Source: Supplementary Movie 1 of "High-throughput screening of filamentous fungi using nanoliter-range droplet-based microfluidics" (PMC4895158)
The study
The authors develop a microfluidic system that encloses single fungal spores in water-in-oil droplets, incubates them, and sorts the droplets by the activity of a secreted enzyme (α-amylase). The fungus is Aspergillus niger; the caption does not name the strain filmed here (the study's reference strain is O58).

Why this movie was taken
It belongs to the first tests of how the fungus behaves in droplets of different volumes. A single spore was encapsulated in a 250 pl aqueous droplet of PGS growth medium in oil. The droplet was immobilized in a drop spot array chip and incubated at 30 °C. Single panel, transmitted-light colour microscopy, probably 40× as in the matching figure; no fluorescent marker is described, so colours report no label. No scale bar is visible. The printed clock reads 10:00 h in the first frame and 22:16 h in the last; the caption states 17 h of incubation, so the clock's zero point is uncertain.

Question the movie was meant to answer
What happens to a single spore and to the droplet holding it during prolonged incubation at this droplet volume, and when?

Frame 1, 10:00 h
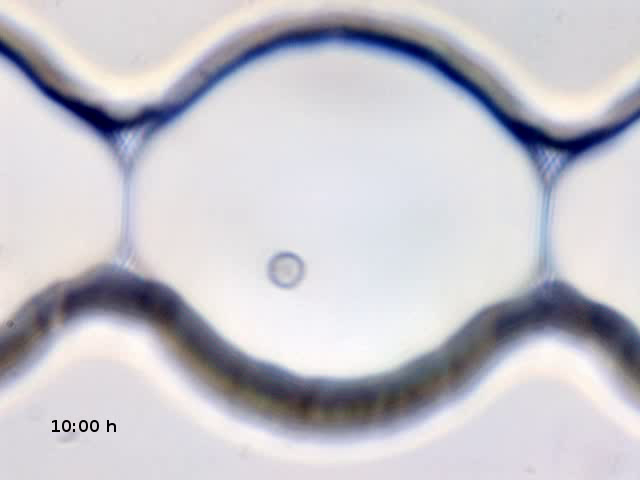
The system is a single *Aspergillus niger* conidium sealed in 250 pl of growth medium, its whole supply of dissolved nutrients. Oil surrounds the droplet, and an interfacial layer, presumably surfactant-stabilised, keeps it from merging with the neighbours that press against it on both sides across thin oil films. Oxygen must reach the cell through the oil.

In *Aspergillus* generally, water and nutrients break dormancy: the conidium mobilises stored mannitol and trehalose, takes up water and expands evenly, remodelling its wall all round. It then polarises, directing secretory vesicles to one site where a germ tube emerges. Hyphae extend at their tips, driven by turgor and local wall synthesis, and the tips are also a major site of enzyme secretion, including amylase. The experiment asks when this growth starts and whether the droplet can contain a filament that keeps lengthening.

The conidium is still in its isotropic phase: it is round, with a smooth, continuous outline and no germ tube. Scaled against a 250 pl droplet, it is roughly 7–8 µm wide, larger than a typical dormant spore of 3–5 µm, so it has probably already swollen. The droplet is intact, with both separating films in place.

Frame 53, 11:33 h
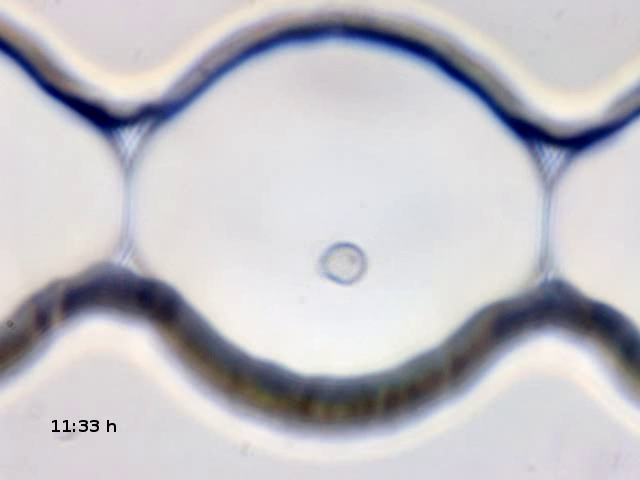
The conidium is still swelling, taking up water and adding wall material as its volume grows. Its diameter rises by roughly a fifth over 93 minutes, gradually and across successive positions, which would mean about 1.7 times the volume if it remains near-spherical. Focus may add a little to this, but the steady trend supports the earlier reading that dormancy was already broken.

By the end the outline is no longer evenly round: one side is drawn out slightly into a shallow shoulder. This may be the first sign of polarity, with vesicles beginning to deliver membrane and wall-building enzymes to one patch of the cortex. No germ tube is distinct yet, and a tilted, slightly uneven cell could look similar.

The conidium wanders back and forth through the droplet. Because it has no motility, flow in the medium probably carries it, and it is evidently not anchored to the interface. The droplet keeps its shape and both oil films, so swelling alone does not strain its containment.

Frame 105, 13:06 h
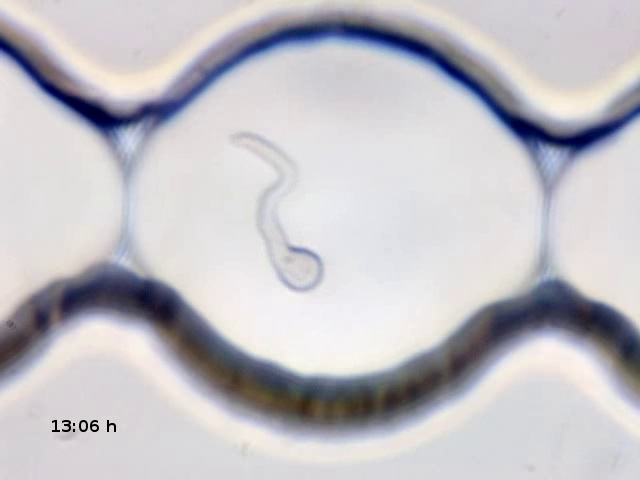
The conidium has germinated: it has switched from expanding all round to building one germ tube. The tube is distinct by 11:49 h, supporting the earlier reading of the shoulder as an emerging pole. The spore body hardly widens afterwards, so new membrane and wall material now goes mainly to the tip, probably carried there as vesicles along the cytoskeleton while turgor pushes the soft apex outward.

Using the earlier size estimate, the tube reaches roughly 13 µm by 12:36 h and 30 µm or more by 13:06 h. Extension thus appears to speed up, as expected when a lengthening tube can supply its tip with more vesicles, although tilt may have hidden some earlier length.

After 12:36 h the tube curves into an S, probably because the apex changed direction as it grew; contact with an oil surface above or below could also deflect it. The germling turns but wanders less, perhaps because the filament adds drag. The tip has not breached the droplet, and both oil films hold.

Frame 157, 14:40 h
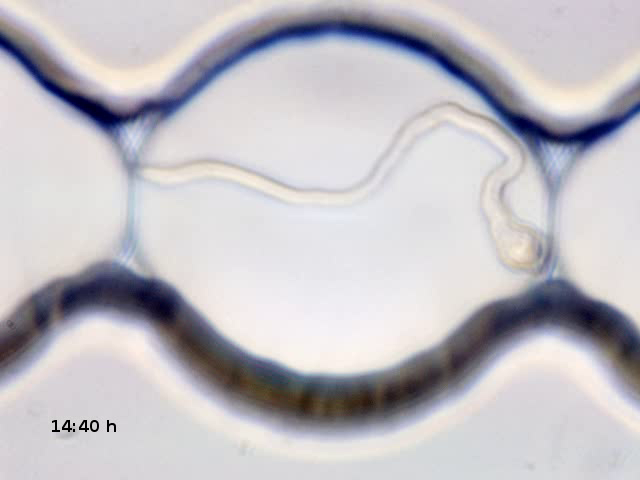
The germ tube has become a long hypha and outgrown the free space in the droplet: by 14:40 h it spans it, with the tip meeting one oil film and the spore body near the opposite one. On the same scale it roughly triples, from 30 to about 100 µm, averaging some 0.7 µm/min. The strong acceleration inferred earlier does not clearly continue, and tilt, especially around 14:24 h, makes short-term rates unreliable.

The tube adds length at its far end. The S-bend near the spore keeps its form while new bends accumulate beyond it, as expected if wall behind the apex has stiffened. No branch or second germ tube is visible, so the apex probably receives most of the secretory supply.

The spore body shifts away from the advancing tip before the tip visibly touches that film, so flow or contact with the curved interface above or below may have moved it. The hypha could now push between the films, but both hold, with no visible entry into a neighbouring droplet.

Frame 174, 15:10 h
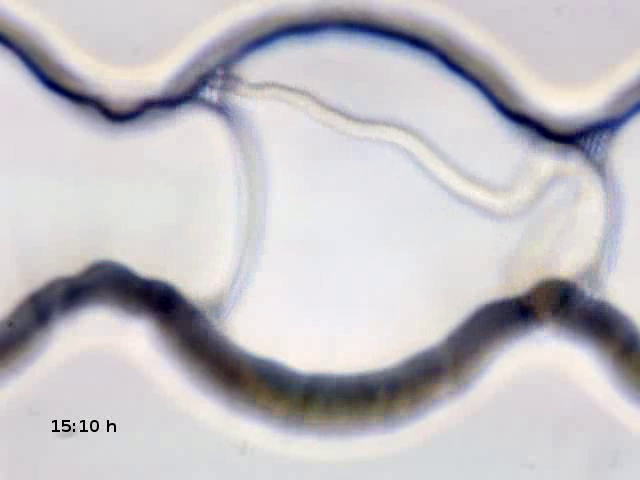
The hypha keeps extending while the droplet is displaced around it. Measured from a bend that stays recognisable, the distal part gains roughly 18 µm in 30 minutes, about 0.6 µm/min, so tip growth continues near the earlier rate despite confinement. The contact at 14:40 h did not hold: the tip lies clear of the film at 14:45 h, meets it again by 14:51 h, then travels with it into the oil-filled corner at the wall, perhaps pinned to the interface.

Both films shift toward the spore end, mainly after 14:54 h, and bulge that way, implying higher pressure on the tip side. A tip pushing its film would drive it the opposite way, so a pressure imbalance among neighbouring droplets is likelier. The tip-side film moves farther, so the droplet may also be losing volume, possibly as water leaves osmotically while nutrients are consumed. The spore body is pushed or tilted out of focus near the opposite constriction. Both films persist, and no breach is clear.

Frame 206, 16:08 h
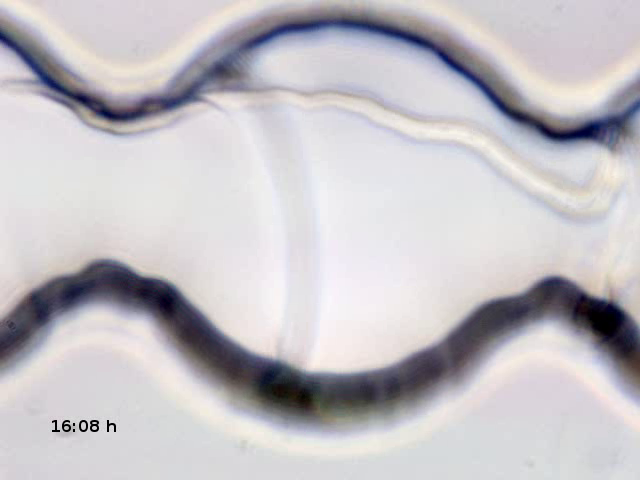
The hypha has outgrown its droplet: its tip passes the film at the oil-filled corner and follows the wall into the neighbouring droplet's space. It starts to emerge beyond the film around 15:19 h, rounds the constriction between about 15:39 and 15:48 h, and leaves the field by 16:08 h. The earlier contact was thus probably the start of this exit. Measured from the recognisable bend, the distal part roughly doubles, gaining about 65 µm, or at least 1.1 µm/min on the earlier scale. Extension has therefore sped up, and nothing suggests nutrients limit it.

The tip-side film persists, so the droplets have not merged. Oil probably reseals around the hypha, though whether the tip is bathed in the neighbour's medium or still sheathed in oil is unclear. If exposed, it could secrete amylase there, mixing the droplets' enzyme signals.

The older hypha slides toward the spore, farther than the film shifts, and its bend is squeezed at the constriction, perhaps partly recoil from the tip pushing on the wall.

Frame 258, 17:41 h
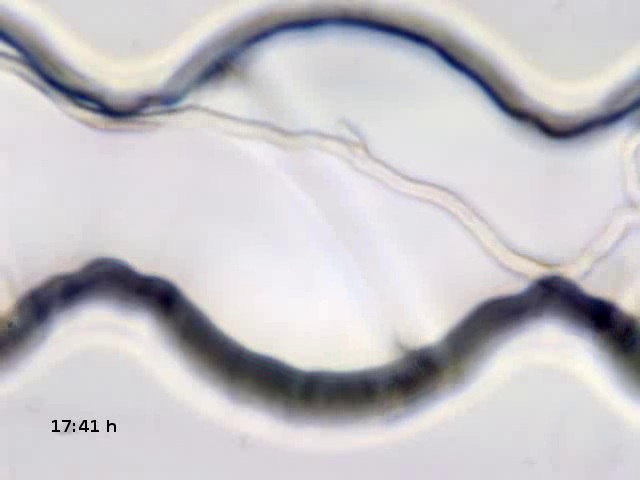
The hypha is starting its first clear branch, so a second growing apex forms while the leading tip is beyond view. On the part still inside the original droplet, close to the tip-side film, a slight bump at 17:11 h becomes a projection by 17:25 h and a thin side branch of roughly 10 µm by 17:41 h. In filamentous fungi, branches arise when vesicles collect at a new cortical site, often as supply exceeds what one tip can use. Nutrients therefore still support growth, though leading-tip extension cannot be measured here. The forked shape near the spore could be another branch or the old S-bend crossing itself.

The older hypha swings across the droplet and braces against the opposite constriction, mostly by 16:38 h. Growth against resistance may bow it, but flow could also push it. The tip-side film persists but tilts, mainly after 17:11 h: one end stays near the hypha's exit while the other slides toward the spore, which fits pinning at the exit plus continued droplet displacement or shrinkage.

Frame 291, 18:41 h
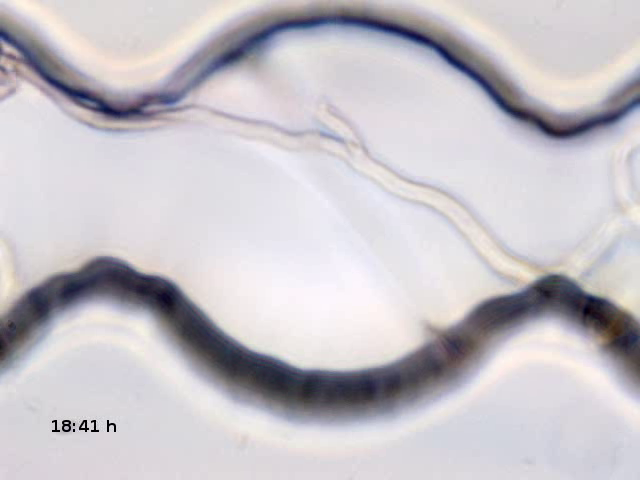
The fungus is now growing from more than one apex, but the new branch is slow. It widens from a thin projection to a proper side hypha and lengthens from roughly 10 to 15 µm, mostly before about 18:12 h, and then barely advances. That averages about 0.1 µm/min, far below the leading tip's earlier 0.6–1.1 µm/min. The leading tip may still take most of the vesicle supply. Nutrient or oxygen depletion in the original droplet, or the nearby film obstructing the branch, could also slow it; some upward growth would be hidden.

Hyphal segments also appear in the neighbouring droplet's space at the far edge: one near the opposite wall by about 17:49 h, and a second, round-ended one in mid-channel by about 18:07 h. The second moves sideways some 14 µm until it lies beside the escaped hypha at the wall by about 18:39 h. They are probably the escaped hypha or its branches curling back, though a neighbour's germling cannot be excluded.

The tip-side film's free end slides further toward the spore until about 18:12 h, then nearly stops. Droplet displacement or shrinkage has thus slowed, with the film still separating the droplets despite the hypha crossing it.

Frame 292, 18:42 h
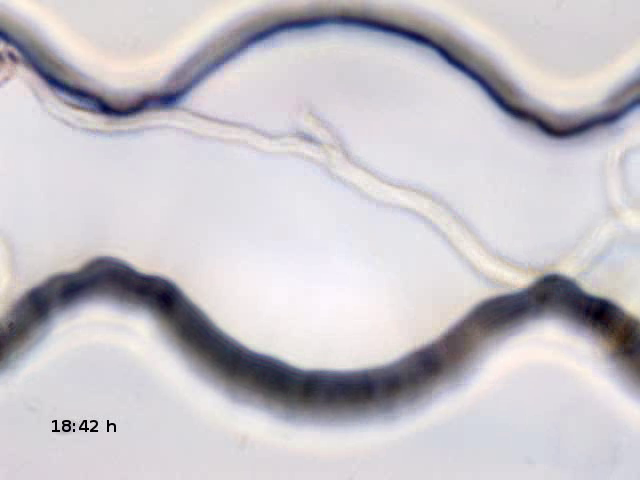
The droplet has lost its containment: the tip-side oil film ruptures and the droplet coalesces with its neighbour. The oblique film crossing beneath the hypha at 18:41 h, and its attachments at both walls, are gone less than two minutes later, leaving continuous medium. A film that drifted for hours and then vanishes within two minutes fits sudden rupture, not further displacement.

The hypha had pierced this film for more than three hours, so it probably thinned the oil or disturbed the surfactant layer until the two aqueous phases touched; spontaneous film failure cannot be excluded.

The hypha and its side branch shift together toward the former film side, by roughly 4 µm on the earlier scale. The branch keeps its length, so this is passive movement: probably elastic recoil as the film releases the hypha, or flow during merging. Nutrients and secreted amylase can now mix, so the droplet no longer isolates one spore's activity.

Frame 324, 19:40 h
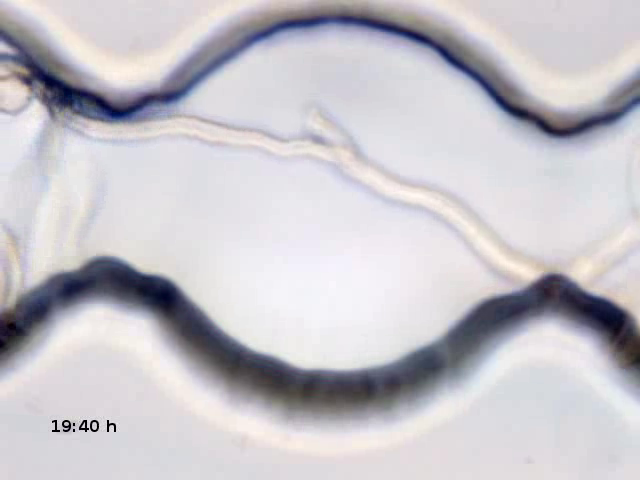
The escaped mycelium is now crowding back toward the original droplet. Until about 19:02 h little changes; then hyphae from the neighbour's side press into the constriction. A dark, looped tangle gathers against the wall, and pale, hypha-wide strands, blurred because they lie above or below focus, cross the channel. Their leading edge moves some 16 µm from 19:11 to 19:40 h, slowing at first; from about 19:33 h a further strand separates and runs ahead of the rest. Because they advance sideways along their length, this is mostly displacement, probably by growth behind them in confined space. The creased dark border may be oil interface dragged along, and a more distant film moving as the merged droplet shrinks could also drive it. They may include a neighbour's germling.

The original hypha slides about 3 µm toward the spore, reversing the shift at rupture, and its spore-side loop leaves view, so the tangle is probably pushing it. Its side branch barely lengthens, although medium can now mix across the lost film. That weakens local nutrient depletion or film obstruction as reasons for its stall and favours competition from other apices.

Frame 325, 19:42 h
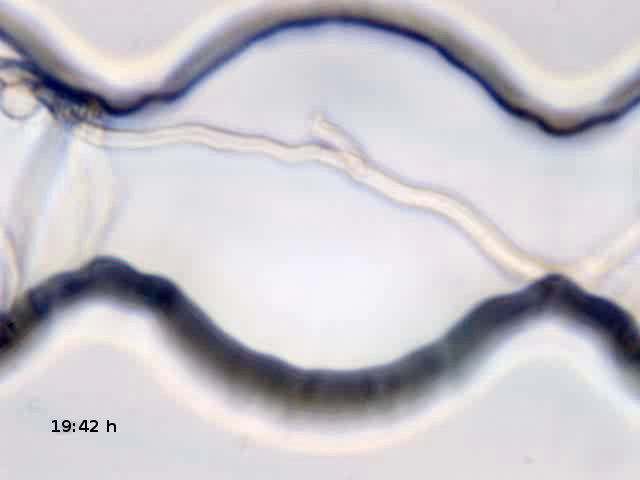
The mycelial tangle is being carried further into the constriction, and passive displacement now explains this better than growth alone. In two minutes the tangle's leading edge and the pale bands beneath it advance together by roughly 5 µm on the earlier scale, against about 16 µm in the preceding half hour. That is faster than the hyphal extension measured earlier, and it happens sideways, all at once.

The pale bands now form smooth arcs from the tangle to the opposite wall, bowed toward the original droplet. Two structures seem to be involved. The leading arcs are hypha-wide, as expected for out-of-focus hyphae bent into loops, while the broader, darker band behind them is probably a more distant oil film. Such a film could drag or press the hyphae along as the merged droplet shrinks or is displaced, and bent hyphae held by it would store elastic load. Defocus leaves the assignment uncertain.

The original hypha is pushed about 2 µm toward the spore and away from the adjacent wall, so it is mechanically coupled to the tangle. Its side branch shows no clear growth.

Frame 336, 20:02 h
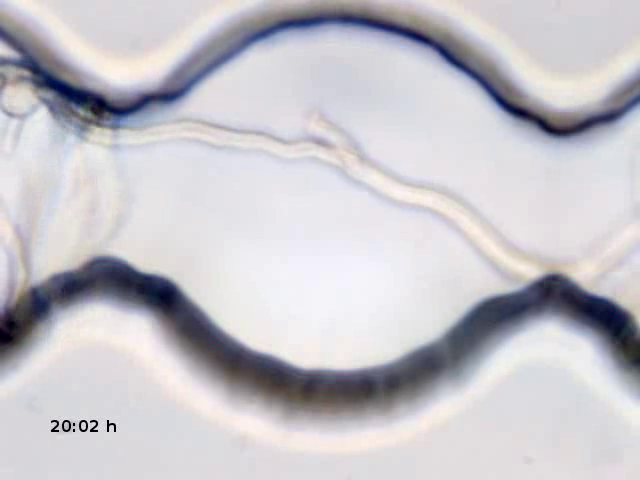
The mycelial tangle and the layers beneath it have almost stopped advancing. The leading arc bulges only another 2 µm or so into the original droplet in 20 minutes, after about 5 µm in the previous two. Tip growth alone would be expected to push more steadily, so this slip and stall supports passive displacement, probably of an oil interface that jumped and is now held at the constriction by the walls and trapped hyphae.

At the edge of view, a strand near the opposite wall still shifts about 3 µm in the same direction, and a short, tube-like projection becomes distinct beside a rounded body from about 19:53 h. This may be a new hyphal tip, but it could equally be an older segment moving into focus, so it does not establish growth there.

The original hypha barely moves and its side branch does not lengthen, so this older region remains inactive at its visible apex, although the leading tip and most of the mycelium lie beyond view.

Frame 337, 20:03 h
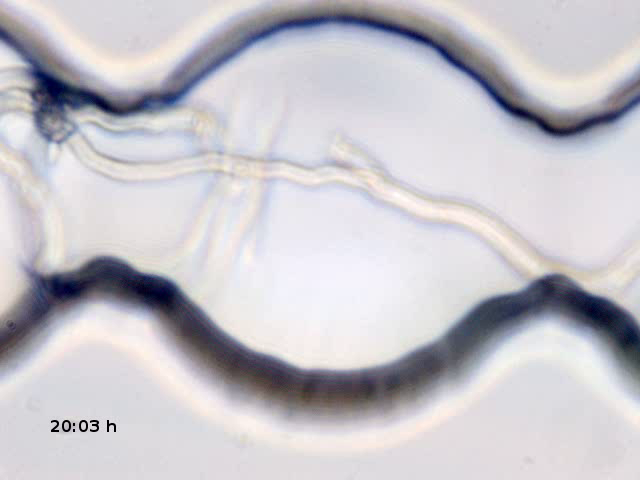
Bent hyphae are suddenly released into the original droplet. In under two minutes the smooth leading arcs at the constriction vanish, and several hypha-wide strands lie about 30 µm further in. That is more than ten times the fastest tip extension seen earlier, so the hyphae were displaced, not grown. Meanwhile the dark tangle pulls back several micrometres the other way and tightens into a compact knot. These opposite movements fit hyphae that an oil interface had held bent under load: when they broke free of it, they sprang or were swept forward and the oil drew back around the knot.

The main film is not clearly lost. The broad dark band behind the arcs keeps nearly the same place across the event and becomes the curved boundary beyond the knot, with another hypha beside it. This is therefore more probably hyphae bursting through an interface than a second merging of droplets, although a thinner film may have ruptured ahead of it, or flow contributed.

The vanished arcs were thus probably hyphal loops pressed against oil. The original hypha bows away from the wall and slides several micrometres toward the spore, carrying its side branch passively at unchanged length.

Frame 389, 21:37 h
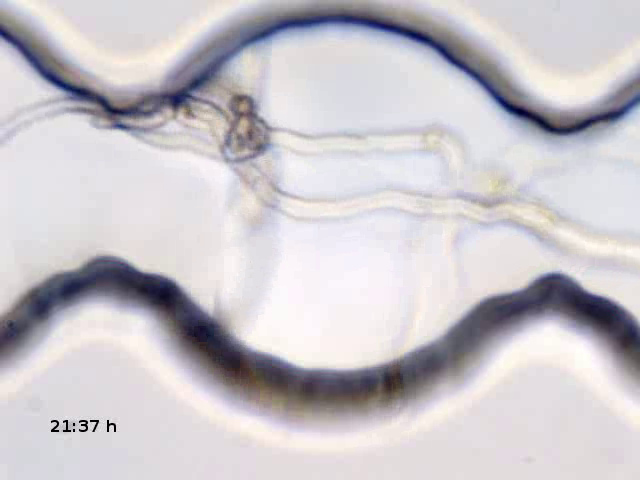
The mycelium is now being carried bodily through the original droplet by the oil film behind it, while probably still growing. The curved boundary left beyond the knot passes the constriction and advances into the chamber, confirming it as a film. The knot travels with it by about 35 µm, slowly until 20:50 h (roughly 0.2 µm/min), then at about 0.5 µm/min once the film starts clearing the narrowest point, as expected if the constriction had pinned it.

The film bulges toward the fungus, so the droplet behind it probably has higher pressure. Growth could contribute if nutrient consumption lowers osmolarity and water leaves for neighbours, though outside displacement is possible.

The original hypha slides along, carrying its side branch out of focus. Trailing hyphae are drawn out along the wall and cross this film too, perhaps reaching a further droplet. One transverse strand gains a visible extension of roughly 15 µm relative to the moving mycelium between 20:03 and about 20:40 h, around 0.4 µm/min, which is probably tip growth; bending into focus could account for part of it. The strands also spread and appear to fork by 21:06 h, suggesting branching, but defocus prevents certainty.

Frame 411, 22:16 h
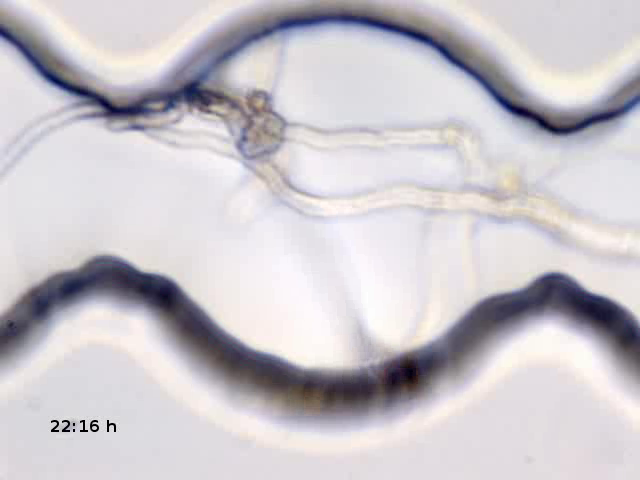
The fungus now acts as an anchor while the remaining oil film pivots around it. The film's free end, at the wall opposite the knot, slides roughly 30 µm in 39 minutes (about 0.8 µm/min), but the hypha-held end and the knot advance only about 4 µm. This resembles the pinning of the first film where the hypha pierced it, and probably reflects hyphae tethered at the constriction and across the oil. The film's bulge flattens as it tilts, suggesting that its pressure difference eased, though displacement or shrinkage continues.

The knot, the bent hypha and the transverse strands shift together by similar amounts with their spacing kept, so this is passive transport, without measurable growth here. Trailing hyphae bow away from the wall, which could reflect added length beyond view or slack.

The film survives to the end but is crossed by hyphae. The answer for 250 pl is thus germination, escape, then coalescence: the filament outgrew its container well before growth demonstrably stopped.

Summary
A swollen *Aspergillus niger* conidium takes up water and expands, then directs growth to one pole. Its germ tube is distinct by 11:49 h, and polarised tip extension, presumably fed by vesicles and driven by turgor, makes a hypha spanning the droplet by 14:40 h. Growth continues at roughly 0.6 µm/min while both oil films are displaced. From about 15:19 h the tip passes one film along the wall, leaving view by 16:08 h; extension reaches at least 1.1 µm/min by the estimated scale. A side branch begins around 17:11–17:25 h but soon nearly stalls. The pierced film lasts more than three hours, then ruptures between 18:41 and 18:42 h, merging the droplets. A mycelial tangle, probably from the escaped hypha, is then pushed back. At 20:02–20:03 h bent hyphae spring about 30 µm forward, while the film behind them apparently survives. Afterwards that film and the mycelium move together, mostly passively, until 22:16 h; one strand probably still lengthens before about 20:40 h.

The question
The movie answers this clearly for this one droplet, partly for 250 pl in general. The spore germinates and its hypha outgrows the droplet, crossing into the neighbour's space before the droplets coalesce. Frames at 11:49, 14:40 and 15:19–16:08 h show germination, spanning and escape; 18:41 and 18:42 h bracket coalescence. Useful containment thus ends about three and a half hours after visible germination, well before fusion. That the hypha caused the rupture is probable but unproven. Clock intervals are reliable, but incubation age is less so, given the 17 h caption; a later paper quotes *A. niger* tips bursting through 250 pl droplets at about 15 h (PMC9681769), which would fit a clock counting from the start of incubation. One droplet gives no escape frequency or comparison with other volumes, and amylase was not measured.

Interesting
First, the oil film tolerates a crossing hypha for more than three hours. The wall may stay oil-wetted until secreted surface-active proteins weaken the surfactant layer; hydrophobins, which lower interfacial tension (PMC9394342), are candidates. The delay is clear; the mechanism is a guess. Compare hydrophobin mutants, and use a dye in one droplet to detect leakage before rupture.

Second, films shift toward the spore from about 14:54 h, before escape. Growth may lower the droplet's osmolarity, so water leaves. The shift is certain, shrinkage only possible. Track whole-droplet volumes beside empty or dead-spore neighbours, and vary the medium's osmolarity.

Third, the side branch stalls near 15 µm while the leading tip had been fast, and stays stalled after droplets merge. This suggests competition between apices, though local damage, septation or hidden vertical growth could explain it; confidence is moderate to low. Image labelled secretory vesicles and septa in three dimensions, then ablate the leading tip and see whether the branch resumes.

